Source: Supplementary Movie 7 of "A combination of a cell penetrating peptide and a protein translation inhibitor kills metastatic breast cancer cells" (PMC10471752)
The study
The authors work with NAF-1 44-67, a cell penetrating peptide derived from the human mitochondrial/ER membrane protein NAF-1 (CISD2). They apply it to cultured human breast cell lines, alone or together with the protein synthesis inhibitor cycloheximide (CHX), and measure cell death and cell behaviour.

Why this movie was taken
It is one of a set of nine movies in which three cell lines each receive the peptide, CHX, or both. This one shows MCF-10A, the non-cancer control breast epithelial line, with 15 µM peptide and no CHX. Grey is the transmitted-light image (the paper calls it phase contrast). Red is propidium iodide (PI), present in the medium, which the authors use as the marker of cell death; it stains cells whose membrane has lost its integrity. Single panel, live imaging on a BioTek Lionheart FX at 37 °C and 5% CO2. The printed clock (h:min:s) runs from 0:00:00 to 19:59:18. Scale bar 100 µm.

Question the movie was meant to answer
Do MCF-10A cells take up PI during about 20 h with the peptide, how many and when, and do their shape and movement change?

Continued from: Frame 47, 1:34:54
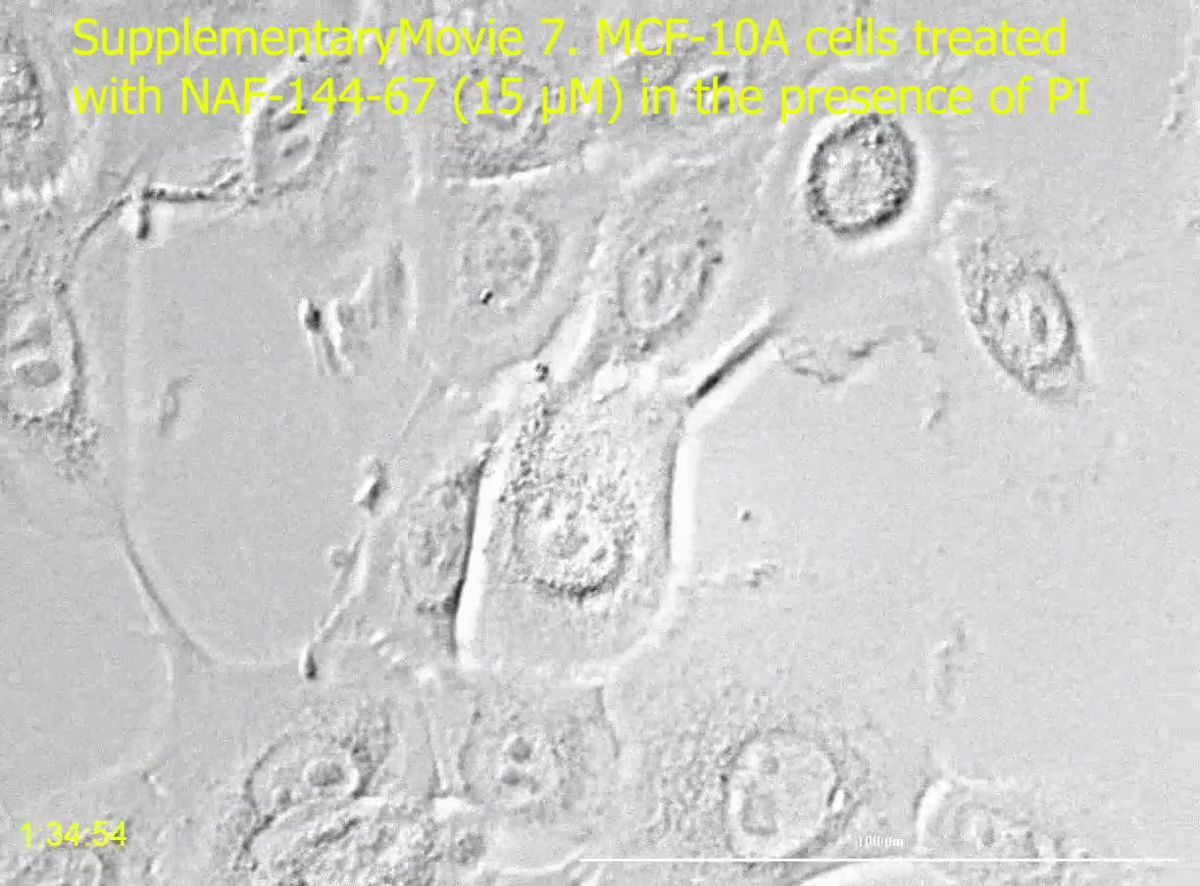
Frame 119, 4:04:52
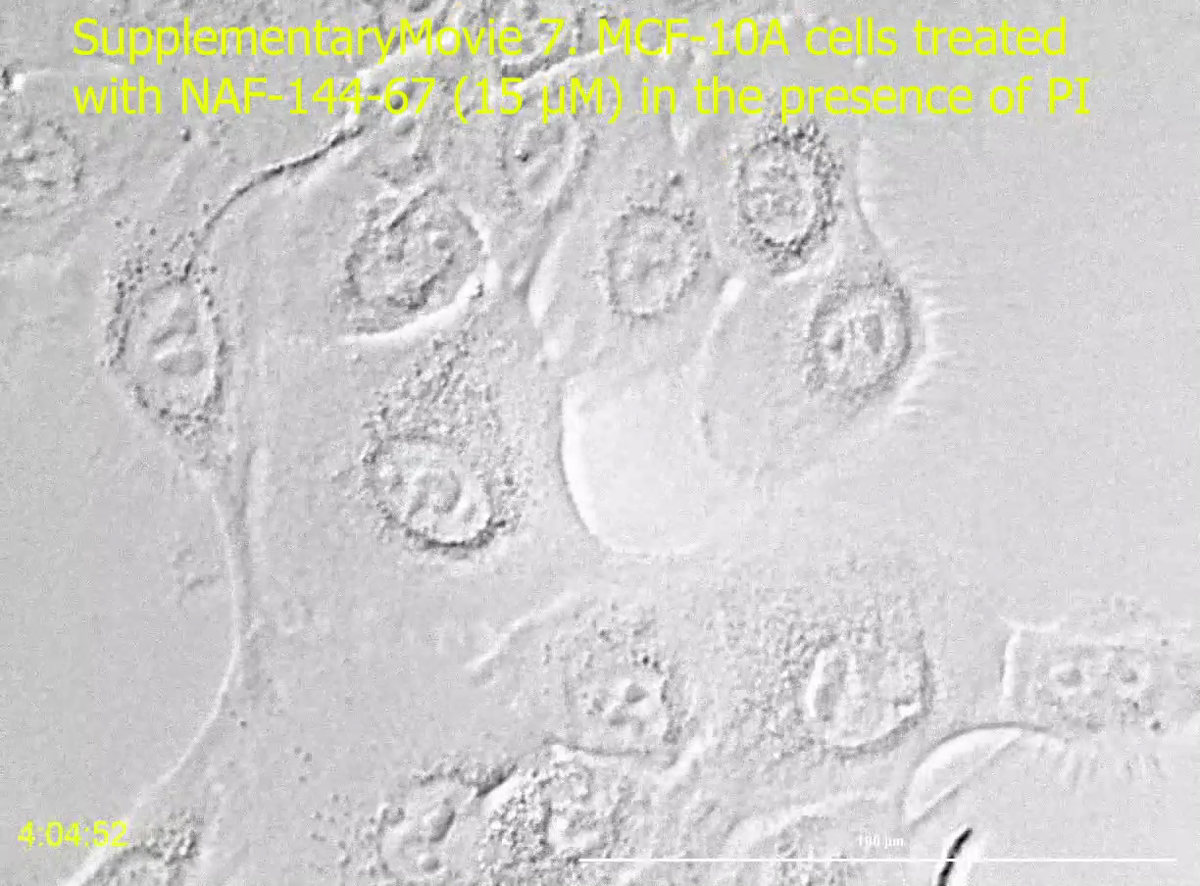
The MCF-10A cells are now building a more continuous sheet, which strengthens the case that they have recovered from the early contraction with the peptide still present. The large cell loses its thick free edge by about 2:25 as a thin lamella spreads outward. Neighbouring lamellae cover the gap left of the cluster, mostly by 3:15, and enclose another, leaving a rounded pocket roughly 30 µm across that is probably still cell-free.

The small cell slides about 50 µm along the large cell's border, so it is probably migrating rather than only being dragged. The far-right cell moves about 30 µm inward behind a fan-shaped front, with spiky retraction fibres at its rear. Branched-actin protrusion in front and myosin-driven rear release would explain this polarity.

The rounded cell flattens again with one nucleus and no visible division, which counts against my mitosis suggestion and against early death; transient contraction fits better.

A PI-positive speck near the upper-left edge is gone by 3:15 and matches no nucleus. Attached cells therefore show no membrane breach at 4 h.

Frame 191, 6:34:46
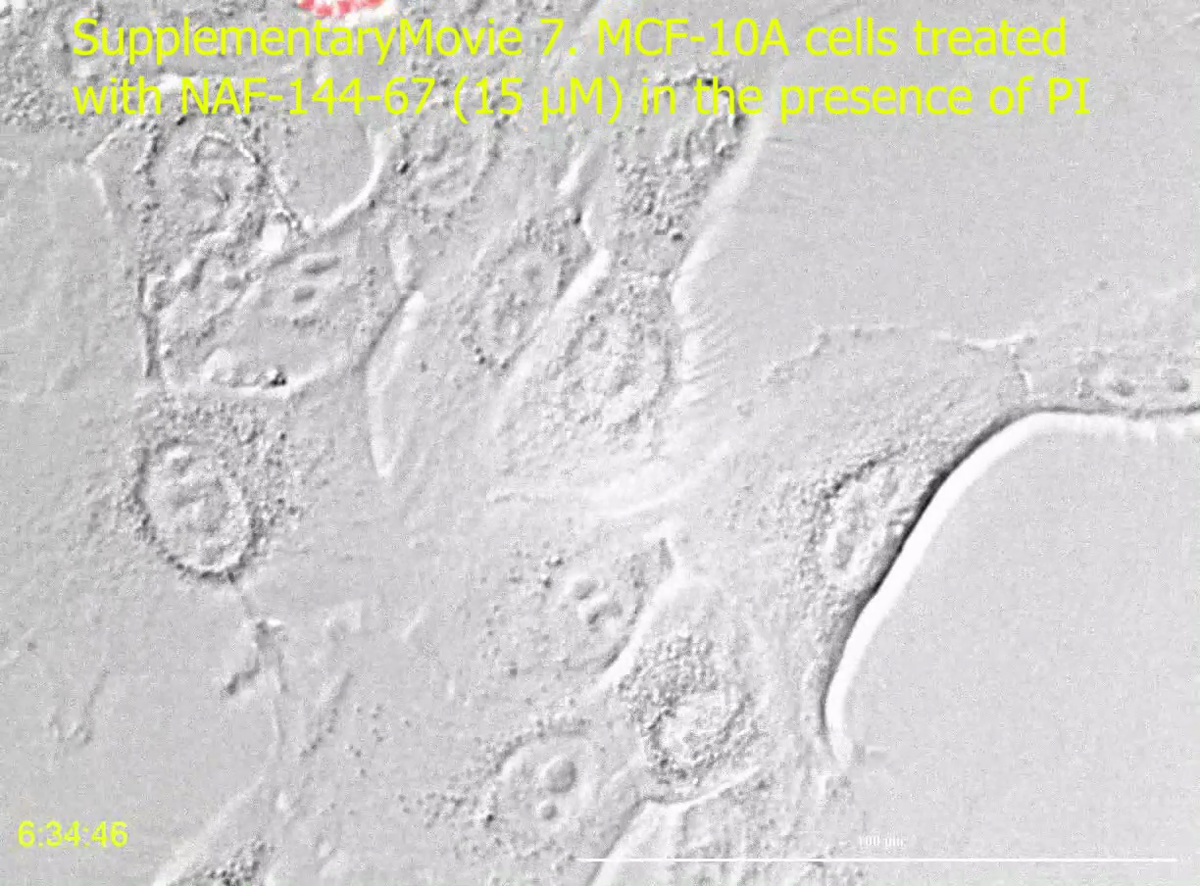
The MCF-10A cells are now moving as a loosely coupled group while closing an internal gap. The large cell and the cells along the upper free edge carry their nuclei about 40 µm leftward, whereas a lower neighbour shifts less than half as far, so stage drift alone cannot explain it. Lamellae close the rounded pocket by about 6:10, leaving a ridge where margins meet or overlap.

The lower-right cell moves its nucleus about 25 µm upward behind a thin, ragged lamella. Its rear becomes a smooth, thick concave edge that flattens the nucleus against it, probably through contractile actomyosin cortex. This edge borders a widening gap, so the sheet is reorganising rather than simply filling in.

A cell at the top border appears to die in view. Its dark, blebbed rim shows from about 4:30 without PI, then takes it up from about 4:54 and brightens over the next half hour, so the visible part loses its barrier within about 25 min of the first blebs. The rest lies beyond the border and may have failed earlier. In the companion movie an untreated MCF-10A cell also blebs and fills with PI, between 6:22 and 6:42, so a death like this does not require the peptide. The other nuclei in view still exclude PI.

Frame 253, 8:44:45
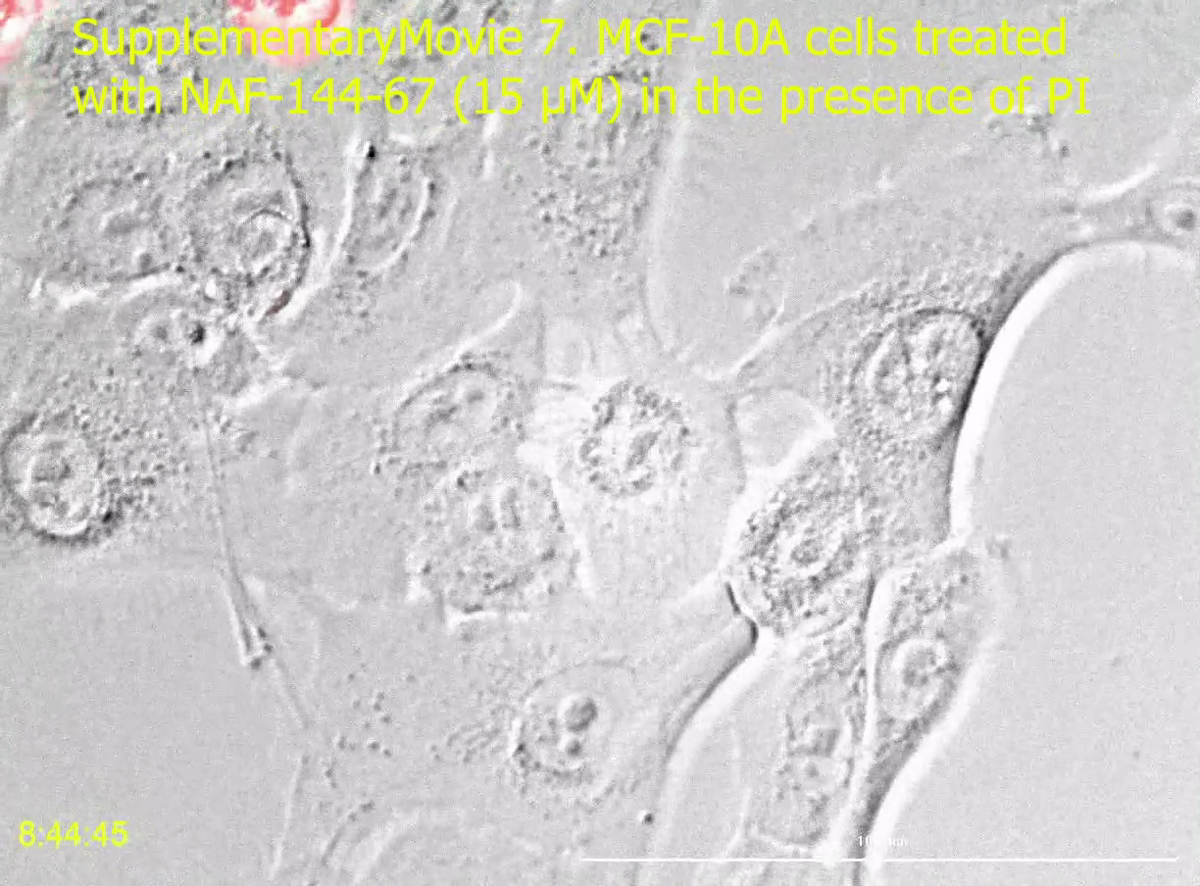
The MCF-10A cells are streaming in different directions, so the sheet is being rearranged rather than carried along together. The granular cell and the thick-edged cell each move their nuclei about 30 µm up and rightward, while the far-left cell goes about 20 µm left. Two cells enter from below and line up behind the thick-edged cell, covering the lower part of the gap. That cell travels largely along its concave border and its nucleus becomes rounder by about 8:00, so the border is better seen as a contractile side than the rear I described. Protrusion, traction and contacts that slip and re-form probably allow this. A taut strand at lower left suggests a remaining adhesion.

One upper-left cell is rounded to about 25 µm across by 7:10, then flattens and loses its sharp outline among its neighbours by about 8:00. Its pair of nucleoli can still be made out and stays PI-negative, so a passing contraction followed by respreading or overlap fits better than injury. In the granular cell just above it, beside a vacuole-like ring, a faint PI speck shows intermittently and more clearly from about 8:35.

A second PI-positive patch enters at the top-left border from about 7:15, probably another dead cell. It arrives already positive, so its breach time is unknown. The first patch moves further into view as a rounded, wholly PI-positive body; intact-looking nuclei still exclude PI.

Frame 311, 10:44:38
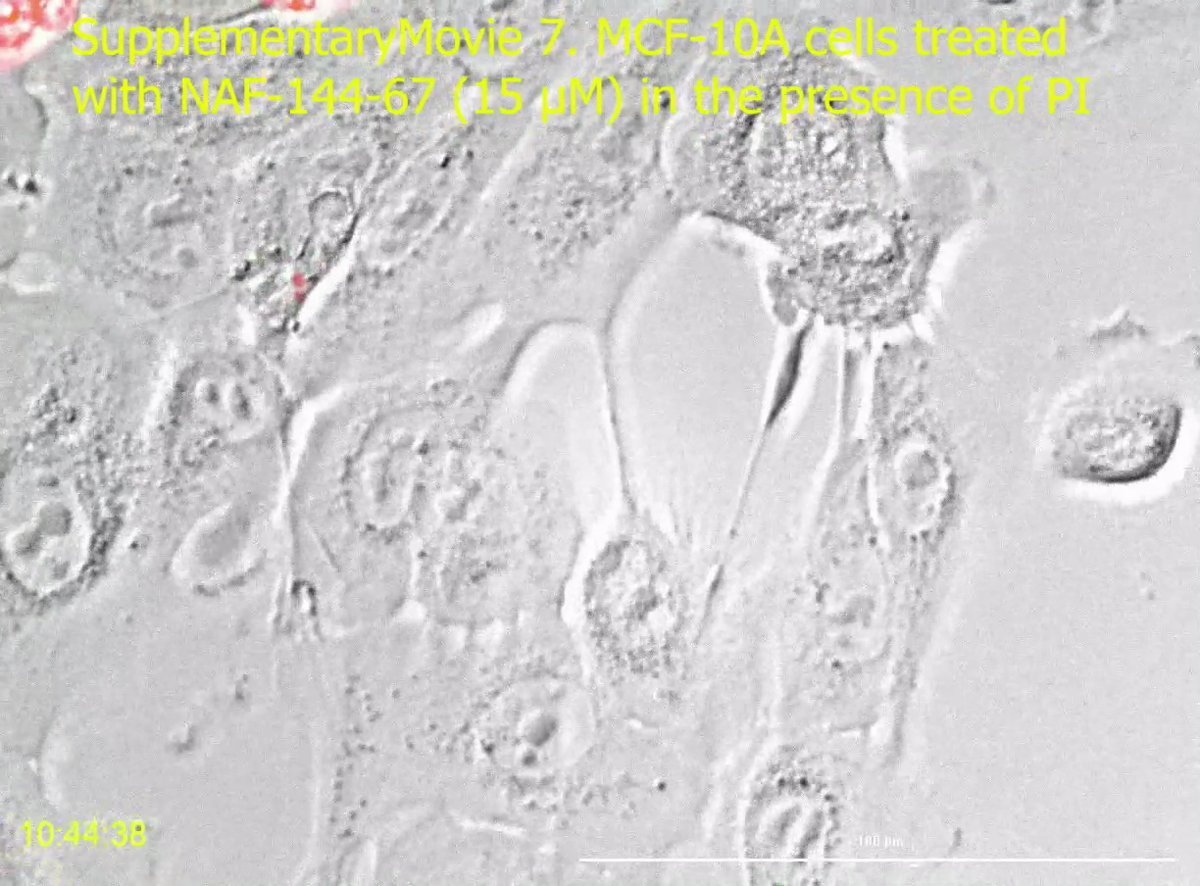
Two MCF-10A cells on the right are pulling out of the sheet, turning a moving front into a stretched, opening tissue. The granular cell and the former thick-edged cell carry their nuclei roughly 40-50 µm upward as a close pair. The smooth concave border disappears between about 10:04 and 10:24, probably because adhesions at its ends give way under actomyosin tension. Long, taut strands link the pair to cells below, while the central cell moves about 25 µm downward, leaving fine fibres across a new gap. Cell junctions and substrate adhesions therefore resist separation, but traction is winning locally. A compact cell with a ruffled margin migrates about 60 µm up the right side and excludes PI, so motility is intact.

In the upper-left cell that holds the large vacuole-like ring, the PI-positive speck of about 3 µm persists, brightening after about 9:20. It is too small for an intact nucleus and stays with that granular material, so a dead-cell fragment, perhaps engulfed, fits better than drifting debris. The neighbour below, which had rounded and flattened, probably survives as a PI-negative cell with a compact, oval nucleus. Aside from the border patches, I see no PI-positive nucleus.

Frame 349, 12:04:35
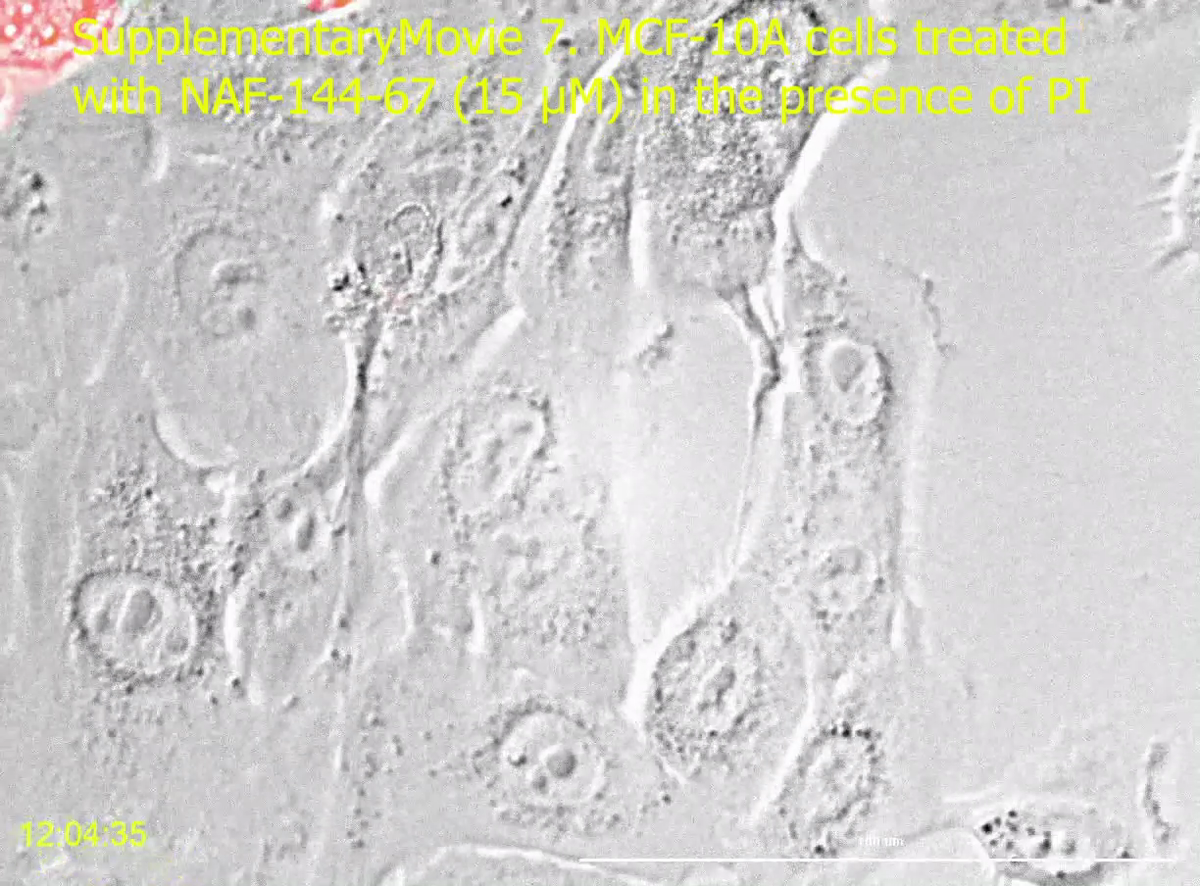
A migrating MCF-10A cell meets the sheet and turns back, showing that these cells can still sense contact and repolarise. The compact cell leads with its ruffled margin, and by 11:12 its broad lamella reaches the granular pair and the cell below. It lengthens along that contact, then by 11:37 separates and heads out of view, trailing spiky retraction fibres. This fits contact inhibition of locomotion; in neural crest cells, cadherin contact lowers Rac1 activity locally and moves protrusion to the free edge (PMC2913244). Before it is gone, a different cell, packed with dark granules, enters from below behind a broad lamella.

In the sheet, the last strand dividing the gap is lost by about 11:12. The gap widens to roughly 45 µm, then narrows to about 25 µm as cells on its left advance and a lamella spreads down from the pair, so tearing has given way to resealing.

The top-left PI-positive patch extends further into view, probably carried by neighbours shifting the same way. The small PI speck travels with its granular material and dims over the last half hour, perhaps by leaving focus. Nuclei in view still exclude PI.

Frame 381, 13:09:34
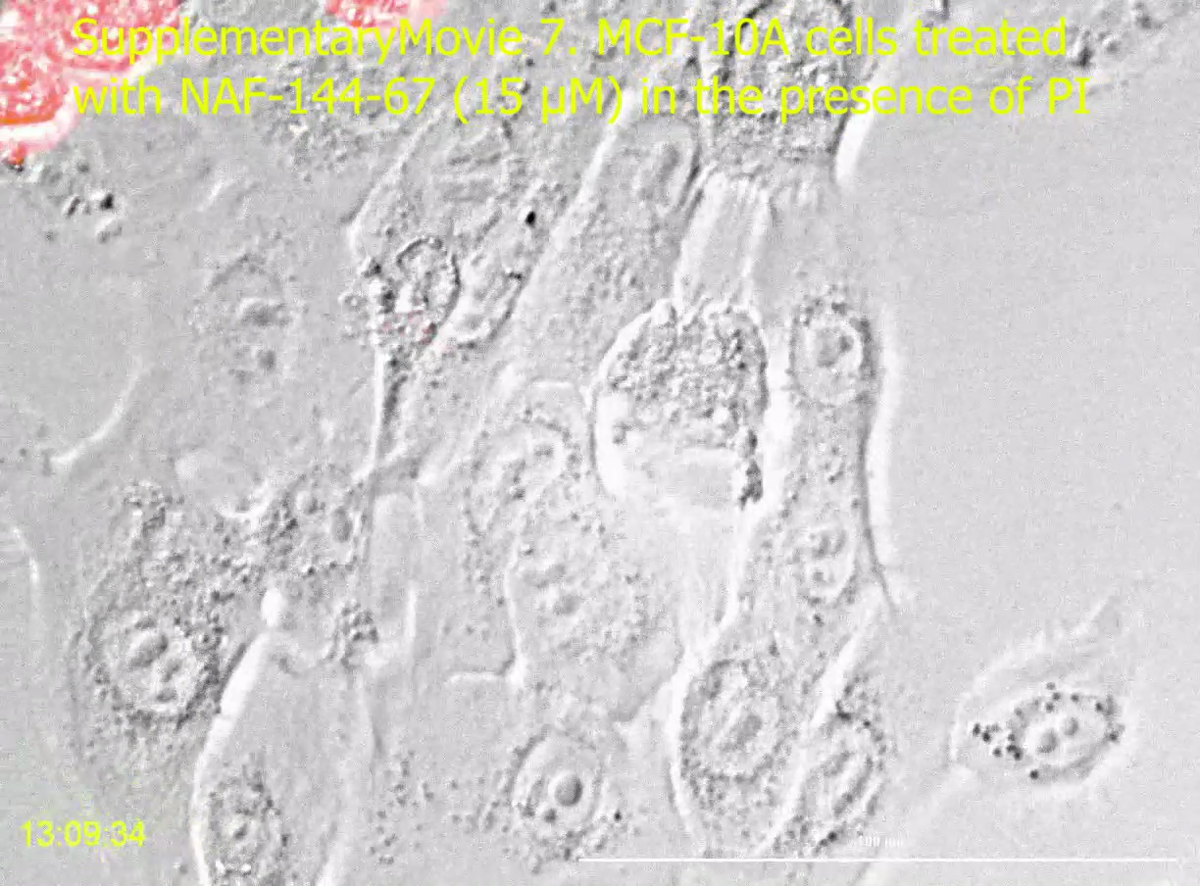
The granular cell reverses direction, leaving its partner and crawling into the gap it helped open. Its thick centre travels about 35-40 µm down the sheet, led by a thin lamella, while the partner's nucleus stays behind near the top. By 12:37 its rear is sharply outlined; the cell then stays compact, and by 13:09 only a fibrous tether about 15 µm wide links it upward. Actin protrusion ahead and myosin contraction behind probably drive this, against adhesions that release slowly. It excludes PI, so its compaction looks like migration, although early injury cannot be ruled out.

The cell with dark granules, a different one from the cell that turned away, migrates about 18 µm upward, spreading a spiky-edged lamella, and another cell moves in at lower left. Cell supply and protrusion thus help reseal the sheet.

The top-left PI-positive material moves steadily further in, its visible area roughly doubling over the hour. It spans more than one nucleus, so several dead cells or displaced remains are possible, and it is already positive as it enters. The small PI speck persists beside its ring.

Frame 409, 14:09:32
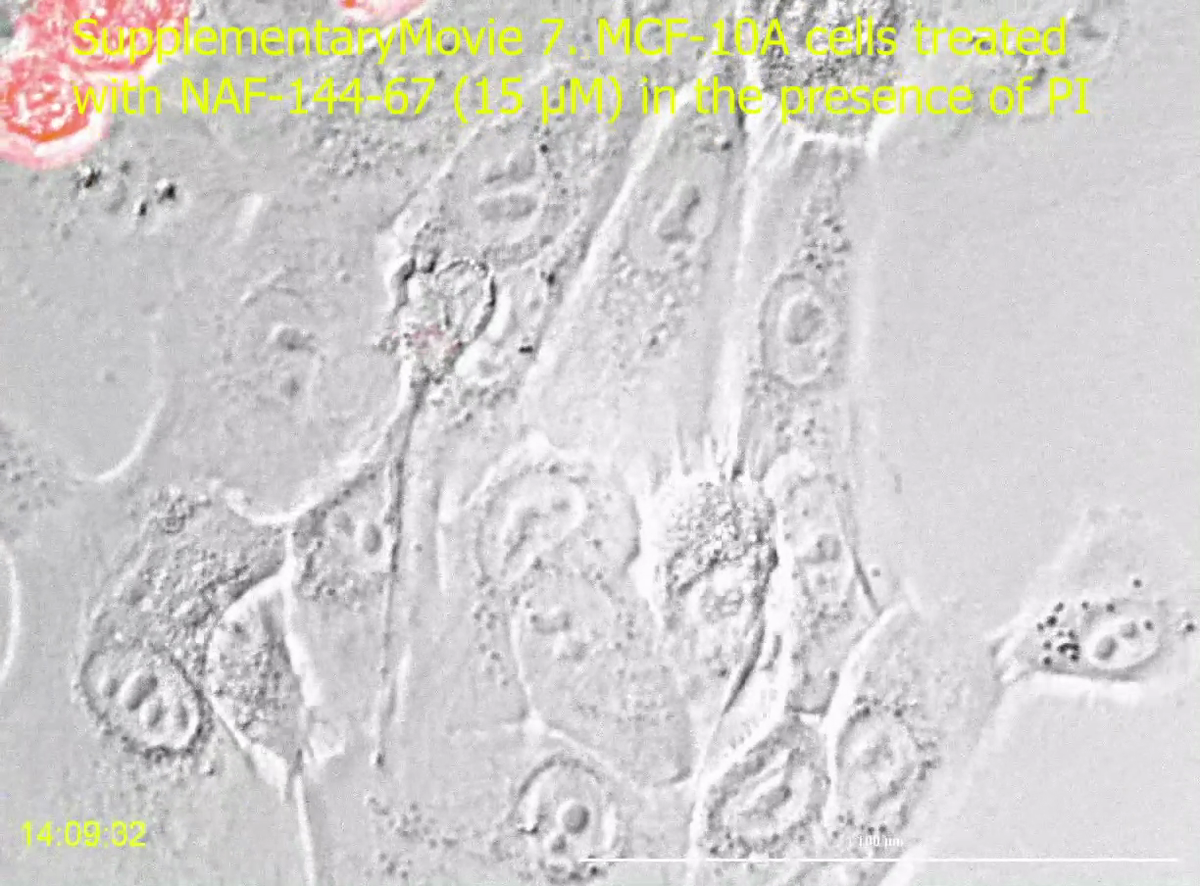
The granular cell keeps migrating down the sheet, but on a shrinking footprint. It travels about 20-25 µm and narrows, and by 13:39 a PI-negative nucleus seems to lie ahead of its packed granules. Its broad tether thins to a line while spiky fibres fan from its rear, so myosin-driven rear retraction is probably peeling it from lingering adhesions. Neighbouring cells spread into the strip it vacates and meet along a straight seam, which continues the resealing.

The lower-left cell moves its nucleus about 30 µm upward, becoming compact and trailing a tail. It presses against a granular neighbour, whose nucleus tilts and sharpens, probably under contact forces. The compact cell with dark granules moves about 15 µm up and outward, its lamella leading and fibres behind.

The top-left PI-positive material now resolves into at least two rounded, nucleus-sized or larger bodies, favouring several dead cells. They arrived already positive, so their breach times remain unknown. The small PI speck stays beside its vacuole-like ring; visible nuclei in the attached cells still exclude PI.

